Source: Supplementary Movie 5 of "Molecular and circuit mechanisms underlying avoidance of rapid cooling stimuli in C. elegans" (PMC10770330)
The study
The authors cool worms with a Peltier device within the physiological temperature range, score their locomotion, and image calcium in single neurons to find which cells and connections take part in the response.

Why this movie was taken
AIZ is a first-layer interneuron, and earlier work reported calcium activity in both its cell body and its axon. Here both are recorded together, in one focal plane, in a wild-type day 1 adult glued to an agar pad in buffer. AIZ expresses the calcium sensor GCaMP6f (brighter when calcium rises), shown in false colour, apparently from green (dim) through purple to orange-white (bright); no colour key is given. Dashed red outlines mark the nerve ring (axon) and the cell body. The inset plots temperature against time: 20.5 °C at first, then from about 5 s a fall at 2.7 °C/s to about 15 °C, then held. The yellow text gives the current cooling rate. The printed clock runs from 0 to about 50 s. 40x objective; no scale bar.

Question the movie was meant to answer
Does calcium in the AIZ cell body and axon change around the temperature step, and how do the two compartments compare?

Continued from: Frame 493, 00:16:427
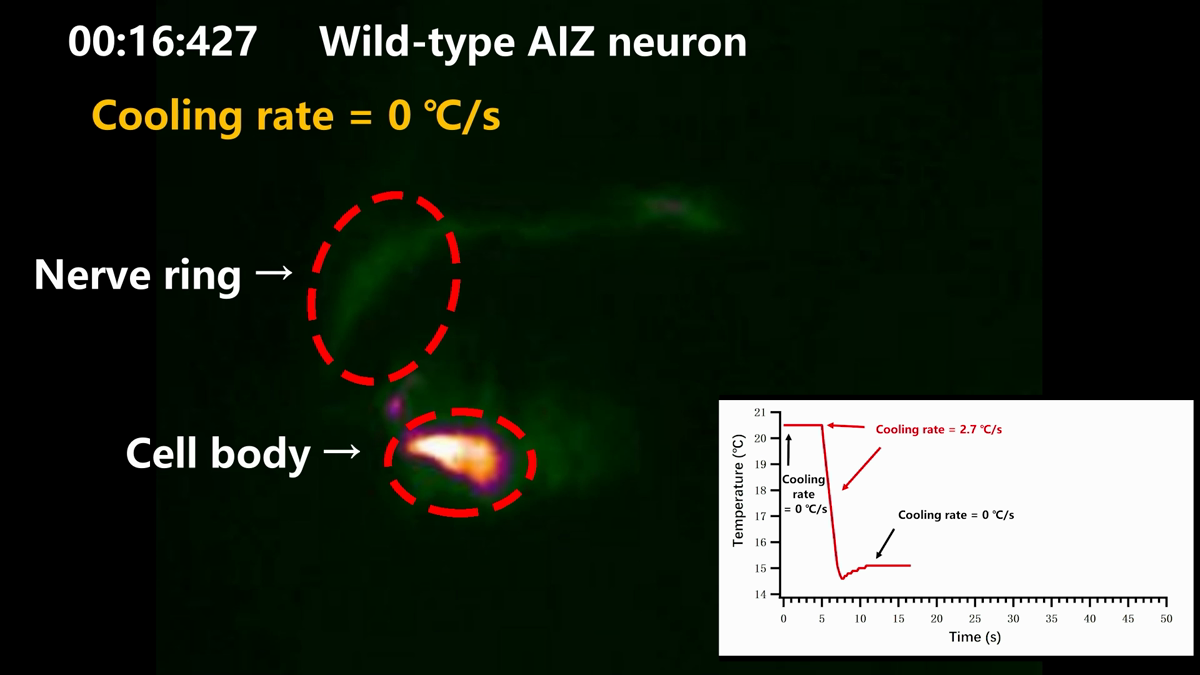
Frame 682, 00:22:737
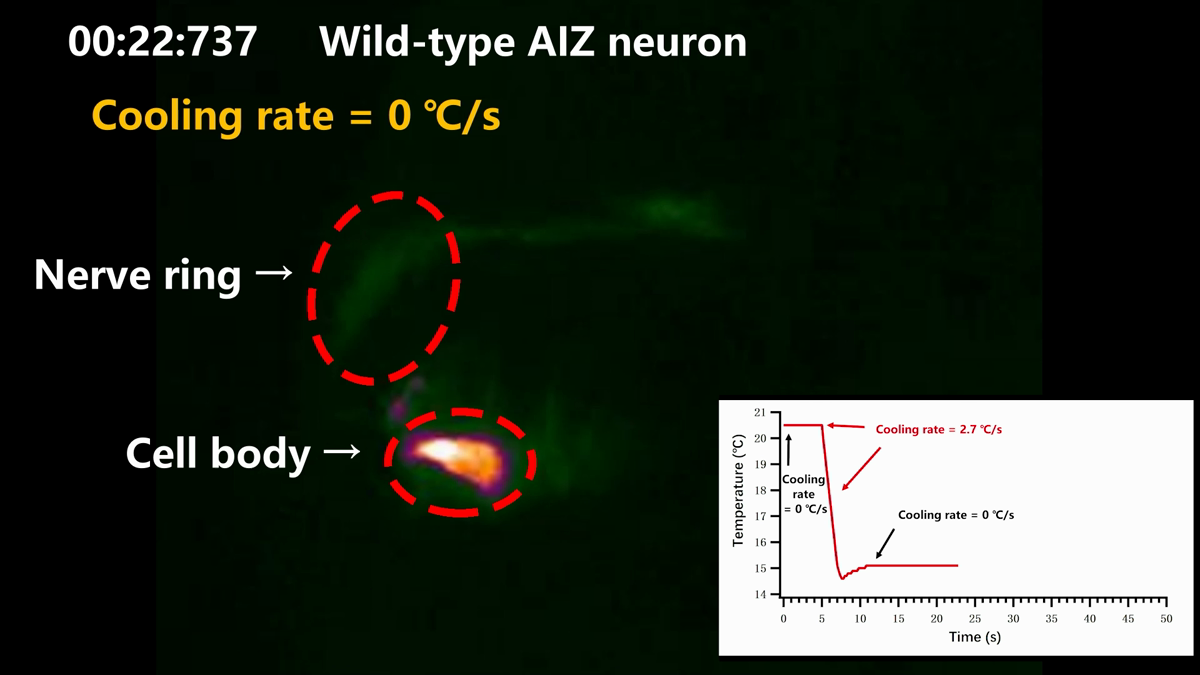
AIZ's soma goes on losing GCaMP6f signal over these 6 s while the worm stays near 15.1 °C, and at about 18 to 19 s it passes its pre-cooling level, some 10 s after its peak. The loss is gradual, without a step or rebound: the most intense region retreats further toward the end of the soma nearest the neurite, and the rear and middle of the cell drop to intermediate levels. The axon in the nerve ring, already below its own starting level, weakens further. The tissue moves only slightly, so lateral displacement explains little of this.

Up to about 19 s, calcium being pumped out or stored as drive onto AIZ wanes can explain the soma's fall. Beyond that, clearance alone should level off near rest, and it does not. The spot beyond the ring also keeps dimming, as it did before cooling, so bleaching or slow defocus probably carries much of the continuing loss. Constant cold still evokes no visible new rise in either compartment.

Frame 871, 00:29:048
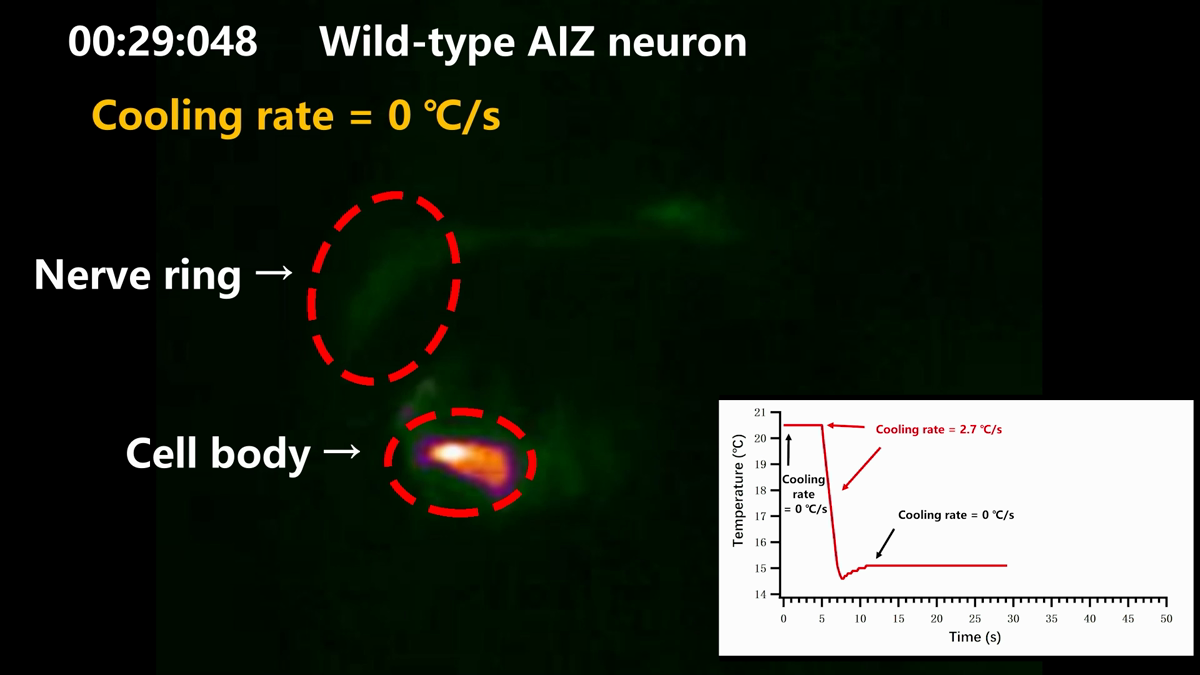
AIZ's soma keeps losing GCaMP6f signal slowly, now about 24 s after cooling began, with no second rise at a steady 15.1 °C. Its most intense region shrinks gradually to a small spot near the neurite end, while the rest of the cell stays at an intermediate level. The axon becomes slightly fainter in the nerve ring, and the neurite stub is much reduced.

At about 28 s the head tissue slips slightly rearward and everything blurs and dims at once: soma, stub, axon, strand and the spot beyond the ring. The soma is sharp again within about a second and resumes close to its earlier decline, so this is a jolt out of focus and not a calcium event. It shows how strongly a small axial shift can change every signal here.

Calcium clearance as synaptic drive wanes could cause part of the long decline, but so smooth and shared a fall, which for the spot began before cooling, is better explained by bleaching or slow focus drift. The late tail is therefore poor evidence for inhibition of AIZ by cold.

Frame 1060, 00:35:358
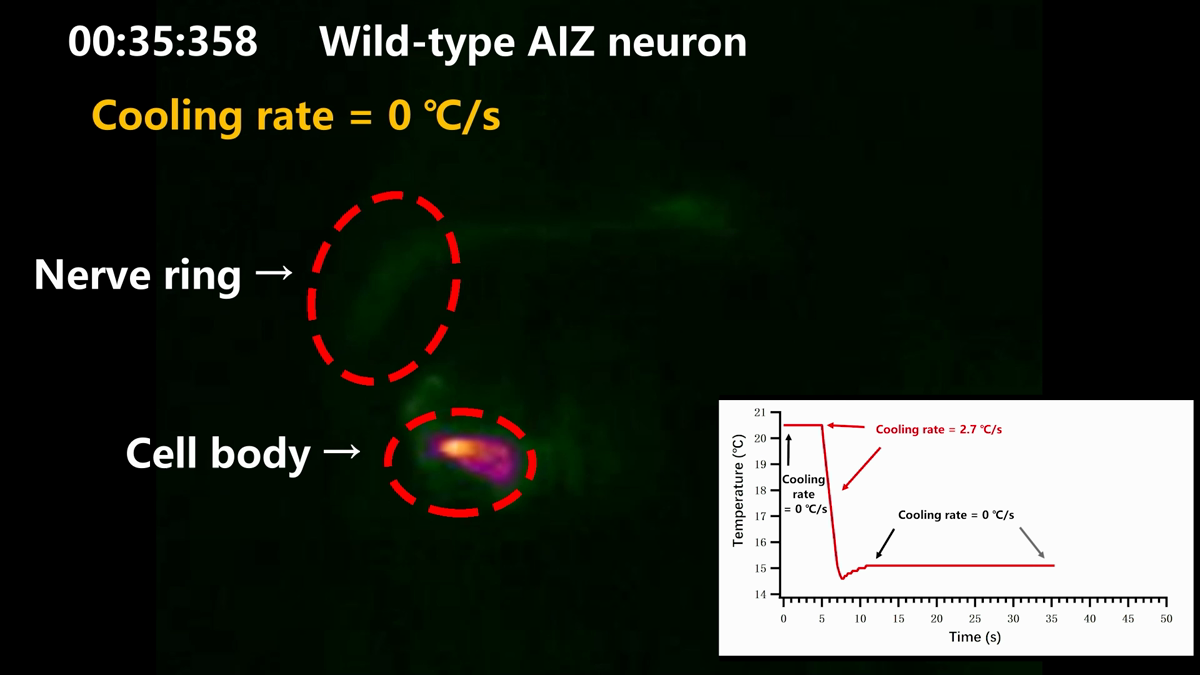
AIZ's soma loses GCaMP6f signal more markedly now, although the worm has been near 15.1 °C for over 20 s. The most intense region near the neurite end shrinks and then drops to a lower level by about 33 s, while the rear of the cell falls further still. The neurite stub stays barely above background, and the axon in the nerve ring fades a little more.

Simple clearance after the earlier rise should slow as calcium nears rest, yet this loss is not levelling off, and the soma is now far below its starting level. AIZ could be losing tonic excitation or receiving inhibition in the cold. But the strand and the spot beyond the ring dim as well, and the soma is still creeping across the field, so fluorescence lost by bleaching or slow defocus fits at least as well. A slow-cooling movie from the same study makes that likelier: the sensory neuron ASH, reported there to give no calcium response, also dims to a fraction of its starting level and its neurites fade from view. The decline therefore cannot be read as a fall in AIZ's calcium.

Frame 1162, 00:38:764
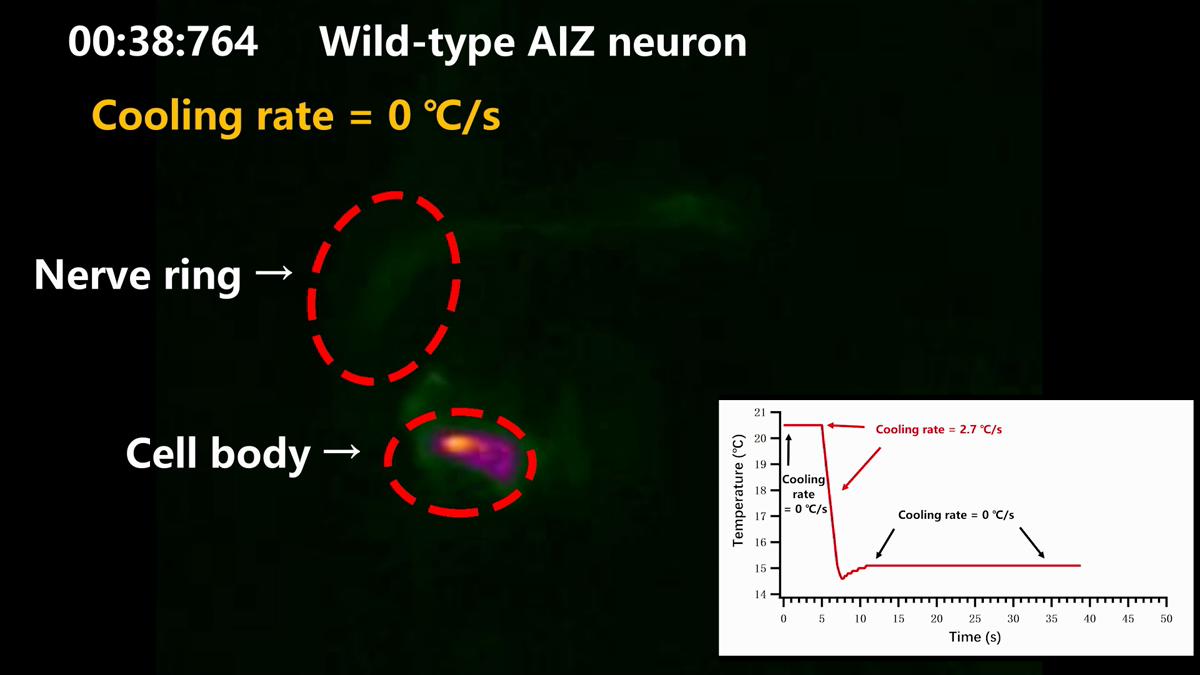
AIZ's soma goes on losing GCaMP6f signal smoothly over these 3.4 s, with no new rise about 34 s after cooling began and the worm still near 15.1 °C. The loss is spread over the whole interval: the hot region by the neurite end narrows and the rear of the cell drops. The neurite stub stays near background, and the axon in the nerve ring fades until its strand is hard to follow.

The tissue hardly moves, so no single shift or tilt explains the loss, and there is no sudden step that would suggest a synaptic event. The strand and spot beyond the ring become fainter and more diffuse over the same seconds. Such a steady, shared decline is what bleaching or very slow axial drift would produce. Reduced tonic drive onto AIZ in the cold remains possible, but this interval adds little support for it. The axon's faintness alone does not show that its calcium is lower.

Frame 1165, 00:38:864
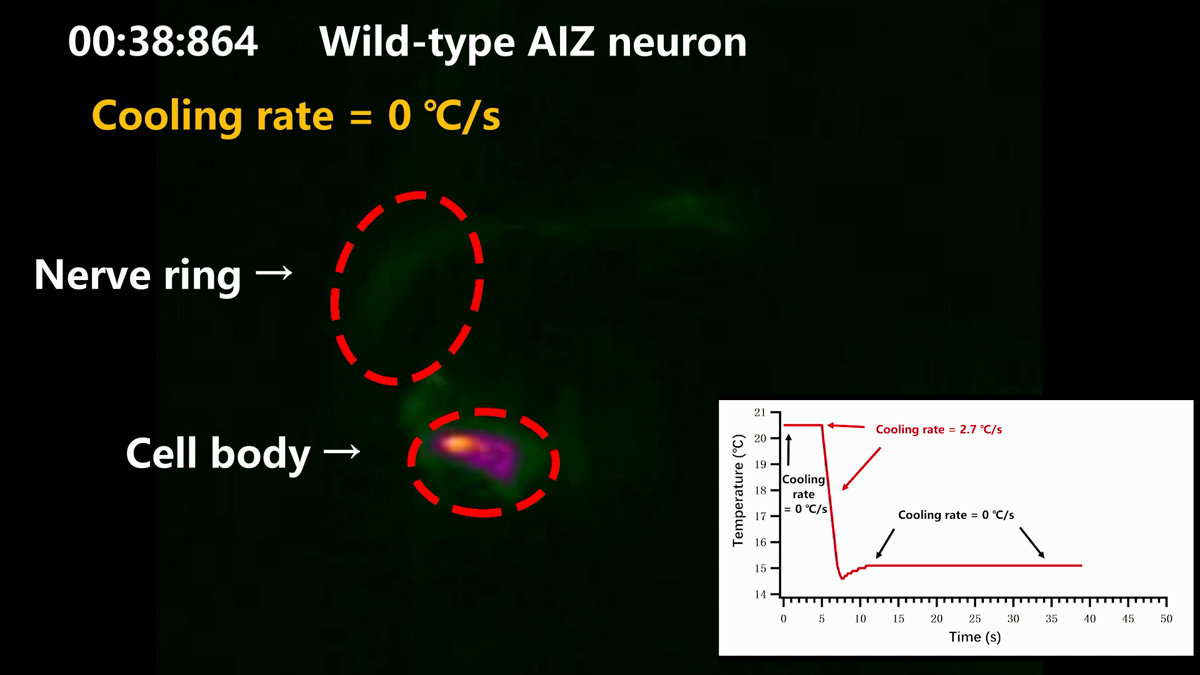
AIZ's calcium is not sampled anew in this 0.1 s, because the same camera image is shown again, about 34 s after cooling began and with the worm still near 15.1 °C. The soma with its small intense GCaMP6f region at the neurite end, the near-background stub and the diffuse axon strand are those of the moment before.

Both outlines shift rearward, but soma, stub and axon stay where they were. The outlines have simply been redrawn, so this is not a head contraction or a movement of AIZ. The authors may be following the soma, which has drifted rearward within its outline since about 28 s.

Nothing here tests whether the soma's slow decline has paused or continued.

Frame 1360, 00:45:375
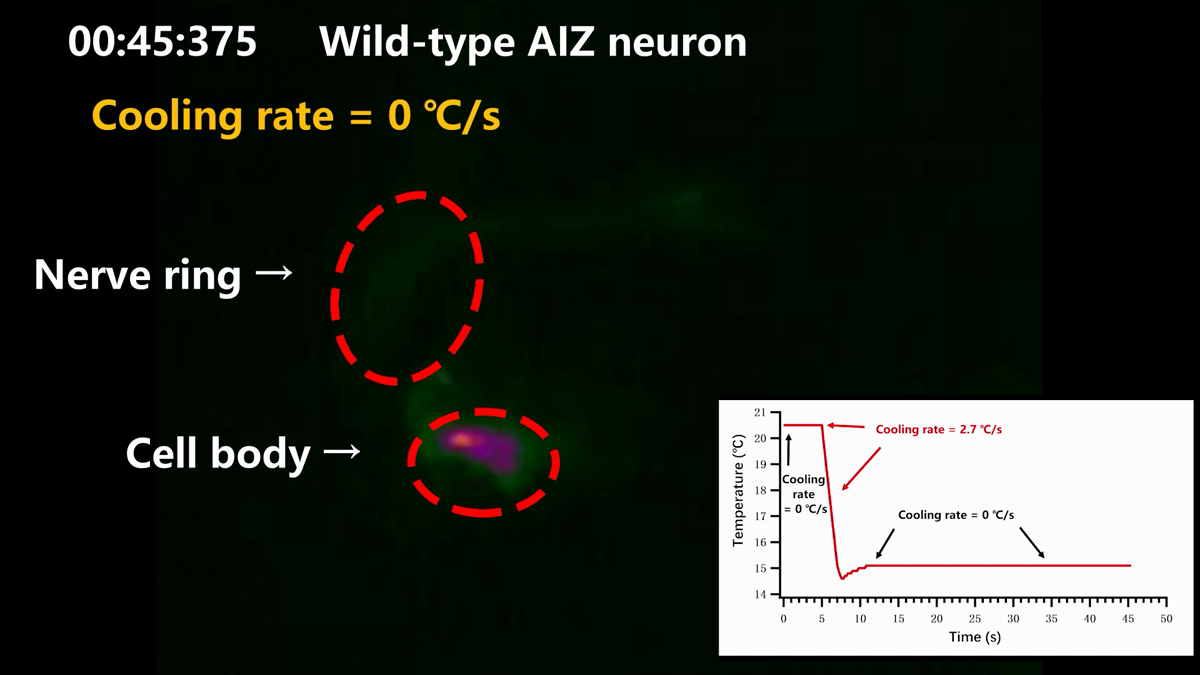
AIZ's soma keeps losing GCaMP6f signal about 40 s after cooling began, with the worm still near 15.1 °C. The loss is gradual, both in the intense region at the neurite end, which shrinks and weakens, and in the rear of the cell. The axon fades almost into background, too dim to compare its time course.

At about 45.1 s the soma, axon, strand and the spot beyond the ring all dim together and largely recover within about 0.3 s. So brief and shared a dip is a flicker of focus or illumination, not calcium leaving and re-entering the neuron.

Apart from that dip, the tissue drifts only slightly, so lateral movement cannot explain the steady loss. The soma is far dimmer than before cooling, so slow clearance after the early rise is not enough. Sustained loss of excitatory drive in the cold could lower resting calcium, but the strand and spot dim too, which keeps bleaching or axial drift the stronger explanation. Rewarming or a constant-temperature control would be needed to separate them.

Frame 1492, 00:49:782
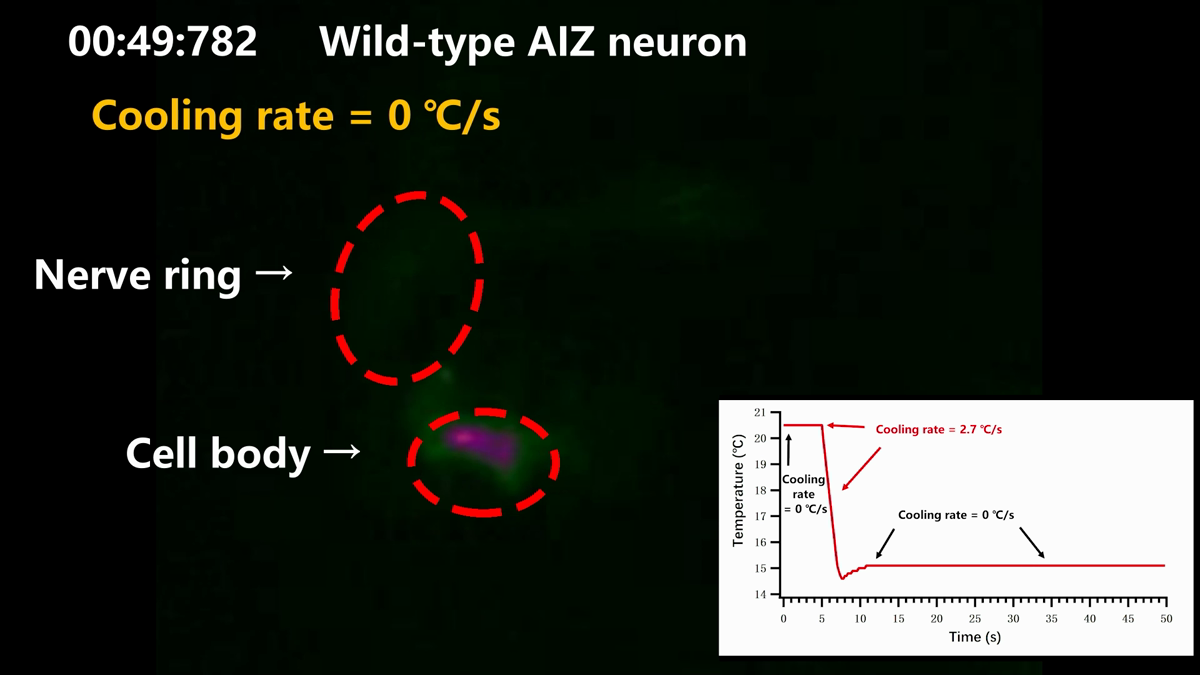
AIZ ends the recording with its soma about as dim as it gets, some 45 s after cooling began and with the worm still near 15.1 °C. The intense GCaMP6f region at the neurite end weakens over these 4 s with only small fluctuations, and the rest of the soma loses a little more. The axon is almost lost in the background, and the strand and spot beyond the ring also fade. The tissue hardly moves.

Across the movie, AIZ's cooling response is the strong, transient rise in soma, neurite stub and axon that starts near 7.7 s and peaks at about 9 to 10 s, probably delayed synaptic input, though head movement began just before it. The axon returned to its pre-cooling level by about 13 to 14 s and the soma by about 18 to 19 s, although a softening axon strand makes that difference uncertain. Steady cold evoked no second rise. The long shared dimming is best put down to bleaching or axial drift unless controls show otherwise; lost tonic drive is unproven. Comparing the size of the response needs a baseline-normalised trace for each compartment and several worms.

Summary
AIZ is an interneuron that receives input from sensory and other neurons and passes it to turning and reversal circuits. Its axon makes and receives synapses in the nerve ring, away from the soma.

From 0 to 5 s, at 20.5 °C, the soma's GCaMP6f signal was fairly steady, while a spot beyond the ring was already dimming. The steep fall to about 15 °C (5 to 7 s) evoked no clear change. Head tissue shifted forward from about 7.4 to 9 s, as temperature passed its 14.6 °C minimum. From about 7.7 s soma, neurite stub and axon brightened strongly together, peaking at about 9 to 10 s. This delay would fit sensory drive building up across synapses, although movement overlapped with it. The axon was back at its pre-cooling level by about 13 to 14 s, the soma by about 18 to 19 s.

At a steady 15.1 °C, no second rise came. Everything went on dimming smoothly to the end, apart from brief losses of signal shared by all structures at 28 and 45 s. Bleaching or axial drift probably dominates this tail.

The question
The movie answers partly. Signal rises in both compartments after the temperature step, starting about 2.7 s after cooling began, while temperature was at its minimum, and peaking 4 to 5 s after cooling began. Neither compartment visibly leads at about four fresh images a second. The axon's rise is half gone by about 11 s and the soma's by about 12.4 s, so the axon appears to recover sooner, with the caution that its strand also softens.

The authors describe the soma's activity as stronger than the axon's. The soma is certainly brighter, but it holds more sensor, it reaches the top of the display scale at the peak, and the colour scale is not given, so relative size cannot be judged here. One worm, a short baseline and movement leave the cause uncertain. Baseline-normalised, motion-corrected traces are needed.

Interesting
1. Soma signal falls far below its starting level without levelling off. AIZ might lose tonic excitation or gain inhibition in the cold, but confidence is very low: the strand and spot dim too, and in the authors' slow-cooling movie ASH, reported to give no calcium response, also dims from the start of the recording. Constant-temperature, rewarming and calcium-insensitive fluorophore controls would separate these.

2. The head shifts almost as one block from about 7.4 s, just before the calcium rise, and the spot beyond the ring brightens along with AIZ. The spot may be the partner AIZ or another connected neuron responding too, or all may share a focus change. Calcium is favoured because the first shift brought no rise and the signal later fell while most of the displacement remained. I am fairly confident of the movement, but not of its cause or link to AIZ. Imaging muscle and both AIZ cells together, with and without paralysis, would test this.

3. The neurite stub, outside both outlines, brightens strongly with the rise and is much reduced by 29 s. Calcium may change more in the proximal neurite than in the soma. Confidence is low, since small focus shifts strongly affect a thin process, as at 28 s. Fast volumetric, ratiometric imaging of stub, soma and axon would show whether it differs or leads.

